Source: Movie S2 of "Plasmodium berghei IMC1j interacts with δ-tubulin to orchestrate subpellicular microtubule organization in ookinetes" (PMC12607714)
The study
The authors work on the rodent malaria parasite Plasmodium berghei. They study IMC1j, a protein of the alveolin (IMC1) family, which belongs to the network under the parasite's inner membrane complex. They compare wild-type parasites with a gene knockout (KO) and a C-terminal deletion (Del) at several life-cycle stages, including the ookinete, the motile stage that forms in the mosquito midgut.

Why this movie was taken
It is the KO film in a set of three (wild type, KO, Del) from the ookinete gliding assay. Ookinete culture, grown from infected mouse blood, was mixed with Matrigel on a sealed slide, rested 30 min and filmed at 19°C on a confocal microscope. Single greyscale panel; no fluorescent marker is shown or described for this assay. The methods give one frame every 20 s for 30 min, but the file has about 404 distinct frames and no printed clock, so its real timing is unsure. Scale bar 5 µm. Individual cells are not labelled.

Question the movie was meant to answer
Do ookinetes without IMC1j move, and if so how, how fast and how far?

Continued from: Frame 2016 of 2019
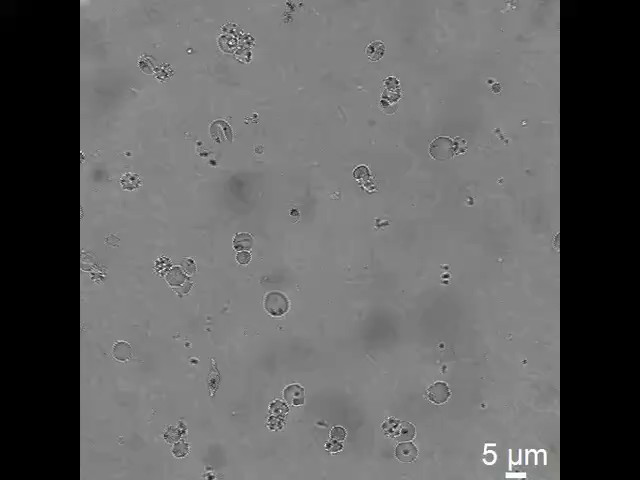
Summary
A *Plasmodium berghei* ookinete glides when actin and myosin A, anchored to the inner membrane complex, pull surface adhesins rearward against the gel. The alveolin network beneath stiffens the cell.

The one convincing ookinete lacking IMC1j moves through almost the whole film, narrow end first. It creeps forward and starts to turn (1–756), arches over (about 1011–1321), points back the way it came (1486), and travels off as a spindle (1751–2016). Tip, probable haemozoin grains and rear all follow one U-shaped path, while neighbouring blood cells stay put. Red-cell rims come and go because the focus drifts.

The path is roughly 17–19 µm and net displacement about 12 µm. With about 404 frames, the film lasts about 30 min if it spans the stated session, or about 135 min at 20 s per frame.

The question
Partly answered. An ookinete without IMC1j can move: it goes narrow end first, by slow creep broken by quicker bursts (about 1180–1300, 1600–1750 and 1945–1993), along a sharply curved path. Frames 1, 756, 1216, 1486 and 2016 together show the turn. Mean path speed is roughly 0.6 µm/min for a 30 min film, or 0.1 µm/min at 20 s per frame, against 7–10 µm/min for wild type in Matrigel elsewhere (PMC3402405, PMC4286792). In the companion films, with the same scale bar and nearly the same length, the moving wild-type cell covers at least 60 µm of path (about 48 µm net) and the Del cell about 29 µm net. If all three share a frame interval, this KO cell travelled about a third as far as wild type. The wild-type cell would itself be slow on either timing, especially at 20 s per frame, so the ratio is safer than the speeds. One cell per film cannot show that losing IMC1j causes the slowness.

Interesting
1. The U-turn is about 8 µm across, wider than the roughly 4–5 µm helix of wild-type ookinetes (PMC4286792). It could be one slow loop or simple steering; ookinetes lacking IMC1h move straighter. The turn is sure, its meaning a guess. Strong bending is not special to the KO, since the wild-type cell in the companion film also folds sharply. Test: 3D tracking of many wild-type, KO and complemented cells.

2. The tip pulls ahead before the rear follows, twice (about 1180–1340 and 1751–2016), and a waist forms before the last burst (about 1673–1885). Rear adhesion may release intermittently, or the cell may squeeze through tight gel. The order is fairly sure, the cause unsure. Test: timed tracking with traction-force beads, gels of different density, or cytochalasin D to confirm dependence on actin.

3. A dark knob travels about 2 µm with the rear, then stays behind from about 1361 as the cell leaves. It may be shed membrane, as reported for IMC1h-KO ookinetes (PMC3402405), or a granule dragged along. The separation is moderately sure, its nature unsure. The broad middle and thin tail, also seen in the Del cell, could likewise reflect a weaker cortex or incomplete maturation. Test: membrane-labelled ookinetes filmed in gel, with blinded shape measurements and electron microscopy.

